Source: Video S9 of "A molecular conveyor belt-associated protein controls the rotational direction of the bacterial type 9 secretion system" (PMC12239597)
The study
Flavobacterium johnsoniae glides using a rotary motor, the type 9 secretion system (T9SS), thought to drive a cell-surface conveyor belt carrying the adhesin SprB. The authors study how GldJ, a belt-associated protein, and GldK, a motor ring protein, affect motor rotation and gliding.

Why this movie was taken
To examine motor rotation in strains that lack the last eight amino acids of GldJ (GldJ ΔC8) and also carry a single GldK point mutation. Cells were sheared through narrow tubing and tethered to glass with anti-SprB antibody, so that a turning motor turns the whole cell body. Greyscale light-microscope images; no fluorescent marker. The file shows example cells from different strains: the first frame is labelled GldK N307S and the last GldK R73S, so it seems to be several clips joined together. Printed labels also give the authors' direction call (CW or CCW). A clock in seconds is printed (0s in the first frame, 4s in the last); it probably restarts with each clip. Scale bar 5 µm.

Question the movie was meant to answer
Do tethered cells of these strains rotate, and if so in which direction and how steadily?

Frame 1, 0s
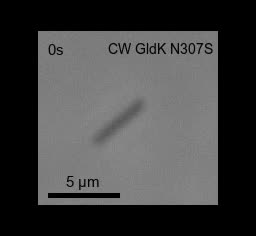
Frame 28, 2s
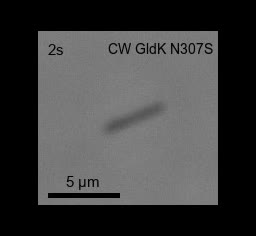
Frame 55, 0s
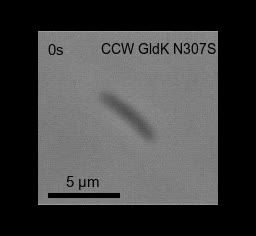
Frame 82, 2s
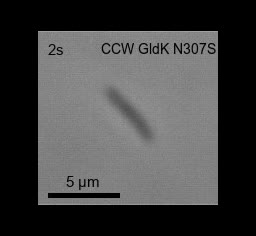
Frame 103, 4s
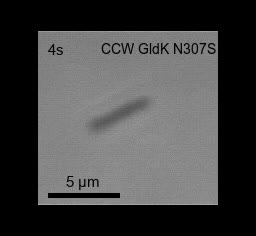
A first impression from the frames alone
Each double mutant runs in both directions, but each motor keeps to one. Seen: within N307S and within R73S, one cell turns clockwise and the other counterclockwise, each for about 4-5 s and one to four turns, with no visible reversal. From other work (PMC13104615): losing the GldJ C-terminal region flips the motor from the usual counterclockwise sense. Inference: a GldK change does not cleanly reset every motor. Motors may be locked into one of two states, perhaps set at assembly or by the local GldJ-GldK arrangement, or may switch too rarely to catch here. Two changes far apart in the GldK sequence giving the same mixed outcome would suggest a shared bistable setting.

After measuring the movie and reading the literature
Mutant motors turn both ways, as already reported
In each of two double mutants of a gliding bacterium, one filmed cell spins clockwise and one counterclockwise without reversing for four to five seconds (4 of 4 cells), but the authors chose these clips to show both directions and report that counterclockwise motors are the minority (1 of 16 and 1 of 6).

What cannot be tested comes first: no clip is long enough to show whether a motor ever switches, and the paper's own counts do not show that the GldK mutations created the counterclockwise minority (2 of 22 against 0 of 21 in the parent, p = 0.49).

Tethered Flavobacterium cells turn because an SprB adhesin is fixed to glass while the secretion motor behind it spins. Wild-type motors mostly turn the cell counterclockwise; without eight residues of GldJ, all 21 scored motors turned clockwise. The movie adds a GldK mutation.

The first reader saw one cell turning each way in each double mutant, with no reversal. Tracking confirms this in 4 of 4 cells. The N307S cells turned 2.6 times clockwise and 1.7 times counterclockwise, the R73S cells 3.6 and 1.4 times, with no backward step of the body axis among 194. Steps stay under 41 degrees, and cell shapes and pivots differ, so aliasing or a reversed copy does not explain it. The cell centre of one N307S cell does show six backward steps, up to 25 degrees; part comes from an incomplete mask on a very small orbit, and the axis does not follow. The R73S counterclockwise cell is unsteady: it nearly stalls, then continues in the same sense. Wild type and parent, one cell each, also ran one way (10.5 and 4.9 turns), so keeping to one direction over seconds is not special to the mutants.

The even split on screen is a choice of examples. The paper reports one counterclockwise motor of six for R73S and one of 16 for N307S, and Fig S4 plots them, each on its own side of zero. Its N307S trace has peaks near 2 Hz that this clip does not (maximum 0.60 Hz), so trace and clip do not match in detail. The authors say the mutations unlocked some clockwise-only motors and place the three residues in one predicted cleft for the GldJ tail, which answers the puzzle of two distant changes with one outcome.

The lasting two-state lock is untested. Some 19 pooled seconds without reversal exclude switching every few seconds but not every ten or more (my estimate). The nearest opened paper is the source itself; a 2026 review calls the direction signal unknown, and the original tethering paper was not available.

The finding is real, selected and already reported. What remains is how long one motor holds its direction.

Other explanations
1. Sampling: the parent makes rare CCW motors too, missed in 21. For: p = 0.49; wild type has about 10% minority motors; only motors making a full turn were scored. Against: seen in both strains, with motility restored. About 40%.
2. Each motor locked in one state for life. For: 0 of 4 clips reverse. Against: about 18.6 s pooled only puts a shared reversal rate under about 0.16 per s (95%, my Poisson estimate); wild type and parent are as one-way. Untested; about 25%.
3. Slow switching between two states: equally allowed; the authors draw a double arrow between ring states. Untested; about 40%. Neither 2 nor 3, for example mixed behaviour: the rest.
4. Brownian turning: the authors raise it for slow motors. Against: 0 backward axis steps of 194. Under 2%.
5. Mirrored, reversed or aliased clip: different cells and small steps. Under 2%, though a mirror flip of a whole recording cannot be fully excluded.
Rivals 1 and 2/3 address different questions and do not sum together.

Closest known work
Nearest: PMC12239597 (the source; opened). Same strains, same video, same mixed directions, with counts. Left as new: only my step-by-step count of no reversals in 4 clips and the R73S CCW near-stalls, both minor.
PMC13104615 (opened): review; GldJ C-terminal loss flips the motor, signal unknown; no double mutants.
PMC8986121 (opened): GldLM proton motor; nothing on tethered rotation sense in the passages found.
PMC9870892 (opened): gliding cells roll CCW about the long axis, a different rotation.
PMC11205867 (opened): review; nothing on motor direction in the passages found.
Not opened: Shrivastava, Lele and Berg 2015 (90% CCW / 10% CW wild type, as quoted); preprint PMC11463627 (unavailable).

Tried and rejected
Aliasing (largest main-movie step 41 deg; controls use full heading). Repeated or spliced frames (present, harmless to sign). One clip being another reversed or mirrored. Brownian turning. A hidden reversal in R73S CCW: it nearly stalls, then resumes CCW. Centroid backward steps: the 6 in R73S CW are all repeated frames; of 9 in R73S CCW, 4 are repeated frames and 5 are at most 0.2 deg; the 6 in N307S CW are not repeats and reach 25 deg, which I put down partly to mask loss and a small orbit since the axis shows none. This corrects my first report, which lumped them together. A significant excess of CCW motors over the parent was looked for and not found.

